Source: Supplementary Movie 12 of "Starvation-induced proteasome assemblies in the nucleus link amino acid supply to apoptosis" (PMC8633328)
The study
The authors starve cultured mammalian cells of nutrients and follow where the proteasome, the cell's main protein-degrading machine, is located, using immunostaining and live imaging. They test how its distribution depends on particular nutrients.

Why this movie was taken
It belongs to the experiments on which nutrients matter. Living IMR90 cells (primary human fetal lung fibroblasts) stably express PSMB4-GFP (green), a tagged subunit of the proteasome's 20S catalytic particle; brighter green means more tagged proteasome. Cells were kept for 8 h in HBSS, a salt solution with glucose as the only nutrient and no amino acids, then treated with a mixture of non-essential amino acids and filmed. One fluorescence panel, no DNA or membrane marker. A clock at top left, in seconds, runs from 0 to 326.3 s over 55 frames (about 6 s apart). It is not stated whether 0 s is the moment of amino acid addition. No scale bar.

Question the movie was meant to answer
Does the distribution of the tagged proteasome in starved cells change after non-essential amino acids are added, and if so how, where and how soon?

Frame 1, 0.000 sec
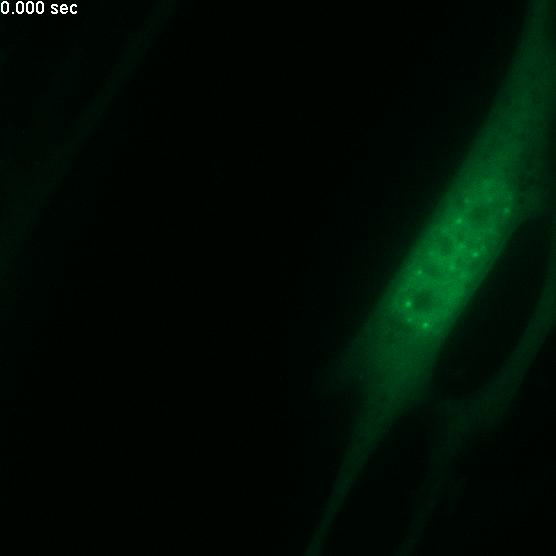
This spindle-shaped lung fibroblast is degrading protein with proteasomes, here reported by PSMB4-GFP, a subunit of the 20S barrel. Capped by regulatory particles, the barrel unfolds and cuts ubiquitin-tagged proteins, recycling their amino acids. In well-fed cells, proteasomes are usually spread diffusely through cytoplasm and nucleus and largely left out of nucleoli. In other work, stress or nutrient loss can gather them into mobile condensates, held together by weak contacts among ubiquitin chains and shuttle proteins such as RAD23B.

After eight hours without amino acids, this cell holds part of its proteasome pool in foci. About ten small bright points lie within an elongated region brighter than the surrounding cytoplasm. With no DNA marker, I take this region to be the nucleus, and its dark rounded areas to be nucleoli. Most of the signal is still diffuse, in nucleoplasm and cytoplasm alike, and I see no comparable foci in the cytoplasm. The neighbouring fibroblasts are much dimmer, probably because they express less reporter.

The experiment asks whether non-essential amino acids alone can undo this arrangement. If the foci are reversible condensates, they should shrink or dissolve into the nucleoplasm; stable aggregates should persist. Because amino acids may already be present at 0 s, this frame may not be a pure starved baseline.

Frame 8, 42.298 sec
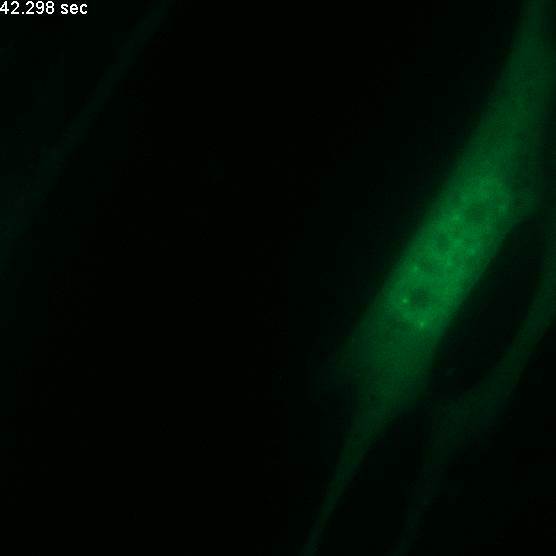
The nuclear foci are losing proteasomes, an early sign that they are reversible assemblies rather than fixed aggregates. By 42 s the PSMB4-GFP points have lost about a third of their excess brightness over the nucleoplasm. Most of that goes in the first 12 s, after which they nearly hold steady. Nearly all stay recognisable in place: those near one edge of the nucleus and the smallest one near its lower end are weak, while the two brightest, one beside the lower nucleolus and one at the nuclear tip below it, remain clear. I see no fusion and no movement out of the nucleus, since the foci keep their positions relative to the nucleoli.

Probably proteasomes are leaving the foci faster than they rejoin, spreading into the nucleoplasm as the weak contacts holding them loosen. Seconds to tens of seconds is too fast for new protein synthesis, but fits dissolution. The diffuse nuclear pool dims by only about 4%, so bleaching alone is an unlikely cause. The nucleoli also lose a little contrast in the first seconds, so a small focus shift may exaggerate the early drop. Without an untreated control here, the amino acids cannot yet be credited.

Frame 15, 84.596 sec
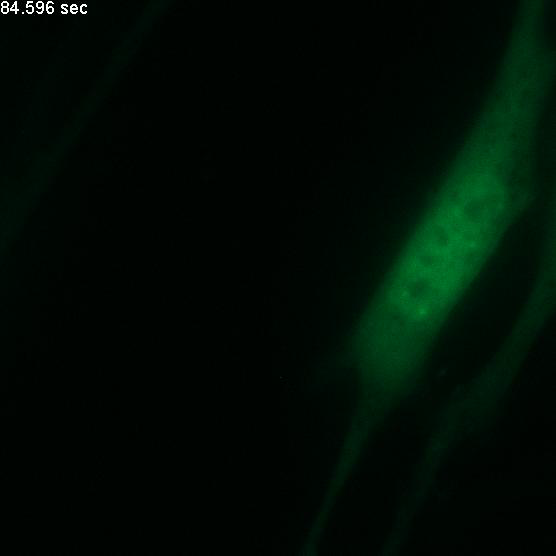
The nuclear foci keep giving up proteasomes, losing about as much again as in the first 42 s. They stay recognisable to about 60 s, then most sink into the nucleoplasm one after another by about 85 s. The focus at the tip of the nucleus below the lower nucleolus is then the clearest survivor, with the one beside that nucleolus and a few others fainter. The foci still show no fusion or export.

The uneven survival fits condensates dissolving, since the initially brightest foci last longest and larger ones should take longer to empty. Nucleoplasm and cytoplasm stay bright, consistent with release into the diffuse pool rather than proteasome destruction, though the foci hold too little to show a measurable gain.

The fibroblast itself changes shape during this loss. From about 66 s its lower body abruptly draws toward the nucleus and narrows, giving up about a quarter of its visible area by 85 s, while the nucleus shifts toward the upper arm. The neighbouring fibroblast's process straightens over the same interval. A speck lying between the cells hardly moves, so stage drift alone does not explain this. Both cells may be contracting or partly letting go of the substrate, perhaps because the medium was disturbed. Nuclear detail softens slightly as the cell changes height, so defocus may exaggerate the loss of foci.

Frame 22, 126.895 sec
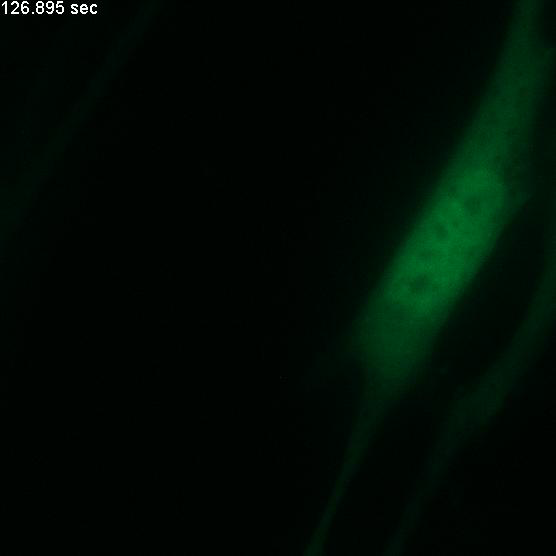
The nucleus completes the dissolution of its visible proteasome foci, leaving PSMB4-GFP diffuse in the nucleoplasm. The focus at the nuclear tip and the one beside the lower nucleolus both weaken in place but can still be made out at 103 s. The tip focus drops sharply by 109 s; at most a trace lingers beside the nucleolus, and no focus re-forms by 127 s. The nucleoli keep about the contrast they had at 85 s, so defocus, which I raised earlier, is now a weaker explanation.

The nucleus remains brighter than the cytoplasm, so the released proteasomes have probably mixed into the nuclear pool rather than being exported or destroyed. Such full reversal argues against stable aggregates. Yeast proteasome storage granules likewise disperse within minutes of glucose return (PMC6886873), though those are cytoplasmic. Here, amino acid sensing may weaken the contacts holding proteasomes together, or the ubiquitinated substrates that scaffold them may be used up; this reporter cannot separate the two.

The retraction of the lower cell body slows by 127 s, after removing about two fifths of its visible area, and the nucleus has moved toward the upper arm by about a tenth of its length. Because retraction and the last losses overlap, a mechanical or osmotic disturbance acting on both remains possible.

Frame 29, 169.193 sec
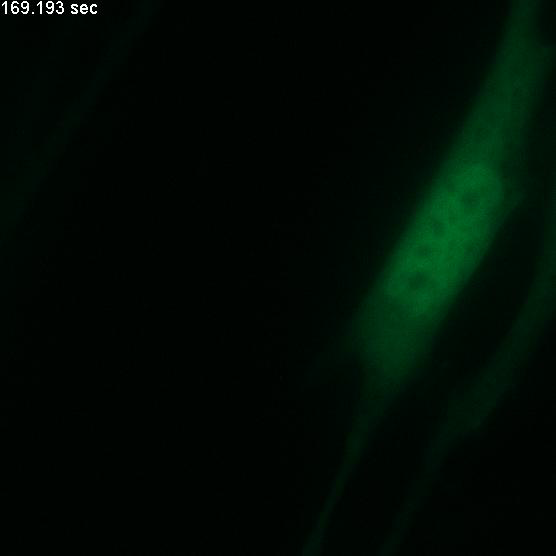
The nucleus keeps its proteasomes dispersed: no PSMB4-GFP focus re-forms through 169 s, so the loss of foci has now held for about a minute. The nucleoplasm stays brighter than the cytoplasm and no cytoplasmic foci appear, which still argues against bulk export or destruction of the tagged proteasomes.

The nucleoli remain in the same arrangement, and the small one just above the lowest becomes more distinct, as does the nuclear border. This probably reflects a slight change in focal plane or cell height rather than proteasomes leaving nucleoli. With such detail resolved, blur alone is unlikely to be hiding foci as bright as those at 0 s, though assemblies too small or dim to resolve could persist.

A lasting dispersed state suggests that the conditions favouring condensation have been removed, rather than the foci briefly fluctuating. Whether the added amino acids or their sensing did this still needs an untreated, identically imaged control.

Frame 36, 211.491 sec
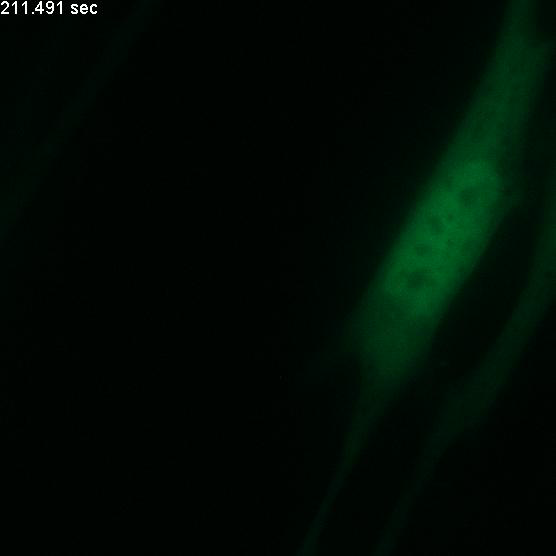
The nucleus keeps its proteasomes dispersed, and no PSMB4-GFP focus returns in nucleus or cytoplasm through 211 s. The dispersed state has now lasted about 100 s, roughly as long as the foci took to disappear, so it is not a brief pause between rounds of assembly. Individual proteasomes probably still exchange through the nucleoplasm, but a uniform signal cannot show that movement.

The nucleoplasm still outshines the cytoplasm and the larger nucleoli stay dark, so dispersal has not opened these compartments to free mixing. A tiny dark body beside the middle nucleolus, faintly visible there since 0 s, becomes clearer. It stays with the nucleoli as the nucleus shifts, so it is probably a small nucleolus or another nuclear body that excludes proteasomes, sharpened by a slight focus change, and not an emptied focus. The small dark spots in the cytoplasm beside the upper end of the nucleus, also present from the start, are probably vesicles or lipid droplets.

The nucleus is now about a fifth dimmer than at 0 s, and the cytoplasm dims with it. That argues against selective export or degradation of nuclear proteasomes. Bleaching probably contributes, but much of the fall came while the cell retracted, so a change in cell height or focus may add to it.

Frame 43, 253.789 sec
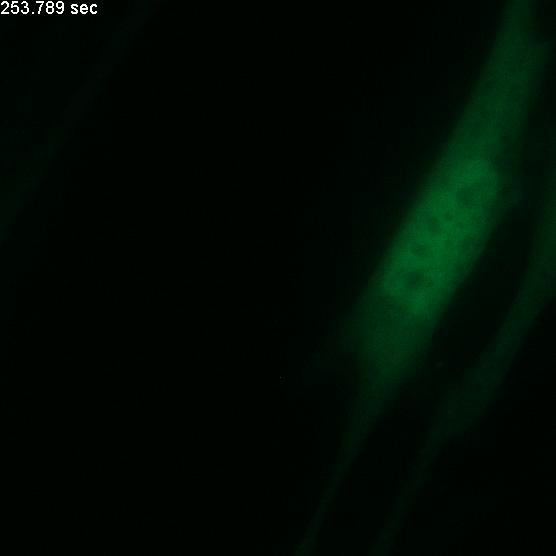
The nucleus shows no new change in proteasome distribution: PSMB4-GFP stays diffuse through 254 s, with no focus re-forming in the nucleus or cytoplasm. Dispersal has now outlasted the dissolution itself, about 145 s against 109 s. This supports a sustained shift away from condensation, and any reassembly must be slower than this or limited to clusters too small to see.

The nucleoplasm remains brighter than the cytoplasm, as expected if the nuclear envelope still keeps the two pools distinct; intact proteasomes are too large to diffuse freely through nuclear pores.

The tiny dark body beside the middle nucleolus is about as distinct as at 211 s and still keeps its place among the nucleoli, as expected of a structure inside the nucleus rather than a vesicle passing over it. Without a nuclear or nucleolar marker, its identity stays open.

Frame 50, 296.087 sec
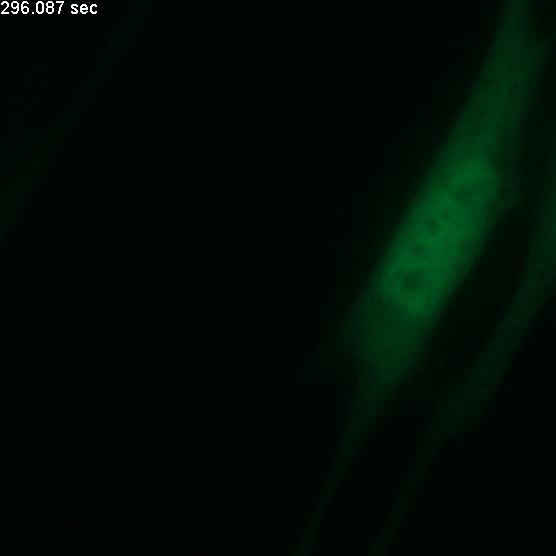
The fibroblast keeps its proteasomes dispersed: no PSMB4-GFP focus re-forms in nucleus or cytoplasm through 296 s, about 187 s after the last one was lost. The nucleoplasm stays brighter than the cytoplasm and the main nucleoli still exclude the reporter, so I see no delayed export or redistribution between compartments.

The cell's retraction has also ended. Its lower body, smallest at about 170 s, is widening slightly again, yet no focus returns with it. If shape change alone had driven the loss, some recovery might be expected here, though the re-spreading is still small.

Three minutes of dispersal is short beside the eight hours of starvation that preceded the movie. Foci could probably re-form over a longer period if amino acids ran out again. What the movie supports is that disassembly is fast and shows no rebound within minutes.

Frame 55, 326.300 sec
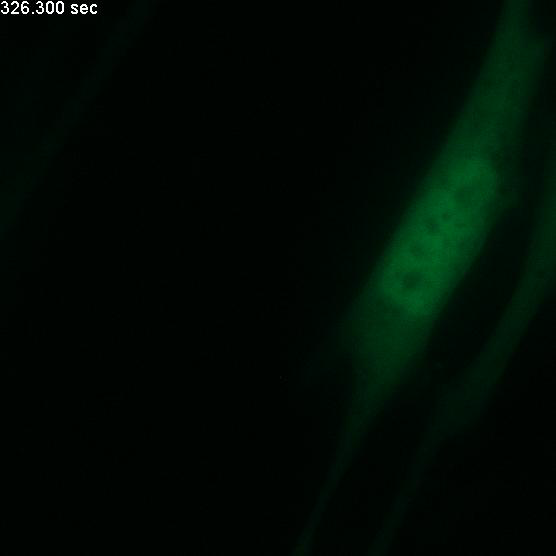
The fibroblast ends the movie with its proteasomes still dispersed: no PSMB4-GFP focus has returned by 326 s, about 217 s after the last was lost. The nucleoplasm remains brighter than the cytoplasm, and the nucleoli still exclude the reporter. The small dark body near the middle nucleolus is a little clearer while the uppermost nucleolus softens, which fits a slight focal shift rather than proteasome movement.

Over the whole movie, nuclear foci dissolve in place within about 109 s and do not rebound, with no sign of bulk export or destruction. That speed argues against new protein synthesis and fits a direct metabolic or signalling effect, but a physical one is possible too. In a companion movie from this study, hypotonic buffer dissolves the foci in little more than a minute and added salt brings them back, with no amino acids supplied. Standard non-essential mixtures lack leucine and arginine, the best-known activators of the growth kinase mTORC1. If amino acid sensing is involved, it probably works through other inputs; asparagine, for example, reaches mTORC1 through the kinase GCN2 (PMC12402317), although that inhibition was measured over about an hour. This is one cell with an uncertain addition time, so crediting the amino acids still needs a matched mock addition.

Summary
Proteasomes cut ubiquitin-tagged proteins and recycle their amino acids. In this fibroblast, starved of amino acids for 8 h, most PSMB4-GFP is diffuse and brighter in the presumed nucleus than in the cytoplasm. At 0 s about ten small nuclear foci also concentrate the reporter, with none comparable in the cytoplasm. The foci lose about a third of their excess brightness, mostly in the first 12 s, and then nearly hold to about 60 s. Most sink into the nucleoplasm by 85 s. Two can still be made out at 103 s, beside the lower nucleolus and at the nuclear tip, and at most a trace remains at 109 s. They fade in place, with no visible fusion or export, and none returns by 326 s. From about 66 s the lower cell body also retracts sharply. The nucleus stays brighter than the cytoplasm and the nucleoli stay dark. Proteasomes therefore probably left reversible condensates and rejoined the nuclear pool, as contacts with ubiquitinated proteins or shuttle factors weakened or those substrates were used up. The nucleus dims by about a quarter overall, the cytoplasm with it. Bleaching probably contributes, but the fall is fastest during and after the retraction, so cell height or focus probably does too.

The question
Yes, the distribution changes: nuclear foci disperse within about 109 s of the movie's start and stay dispersed for another 217 s. Comparing 0 s with 42 s shows partial loss, 42 s with 85 s the disappearance of most foci, 109–127 s its completion, and 169, 254 and 326 s its persistence. Nuclear enrichment persists, so I see no bulk export. The movie answers how and where fairly clearly, but how soon only partly, because the addition time is not given. It cannot credit the amino acids by itself, since only one cell is informative and no mock addition is shown. Other work reports that these starvation foci dissolve when amino acids return (PMC11911490), and in a companion movie foci in starved cells persist for hours, though filmed every three minutes. Another companion movie shows hypotonic buffer dissolving foci in little more than a minute, so an osmotic effect of the addition must be excluded. Nucleoli that remain visible make blur alone unlikely.

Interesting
The cell's lower body begins to retract at about 66 s, just as the remaining foci start to fail, and loses about two fifths of its visible area by 127 s. The neighbouring fibroblast's process straightens in the same period, while a speck between the cells hardly moves until after 120 s. I am confident of the shape change, not its cause: contraction, loosened adhesion or a disturbance from the medium could each do it. Mock addition, fixed fiducial beads and a myosin inhibitor would separate these, and show whether foci dissolve without retraction.

The foci weaken in two steps, a quick drop in the first 12 s and a second loss after about 60 s. The first could be an early response or the focus settling; the second could be amino acids taking full effect or the change in cell shape. Confidence is moderate in the timing and low in the cause. Fast z-stacks starting before addition, over many cells and with RAD23B and ubiquitin reporters, would test it, together with an osmotically matched mock addition.

A small dark body beside the middle nucleolus excludes the reporter. It is faintly visible from 0 s, clearer after about 200 s, and moves with the nucleus throughout. It is therefore probably a small nucleolus or another nuclear body rather than an overlying vesicle. Fibrillarin and nuclear speckle markers in z-stacks would identify it.

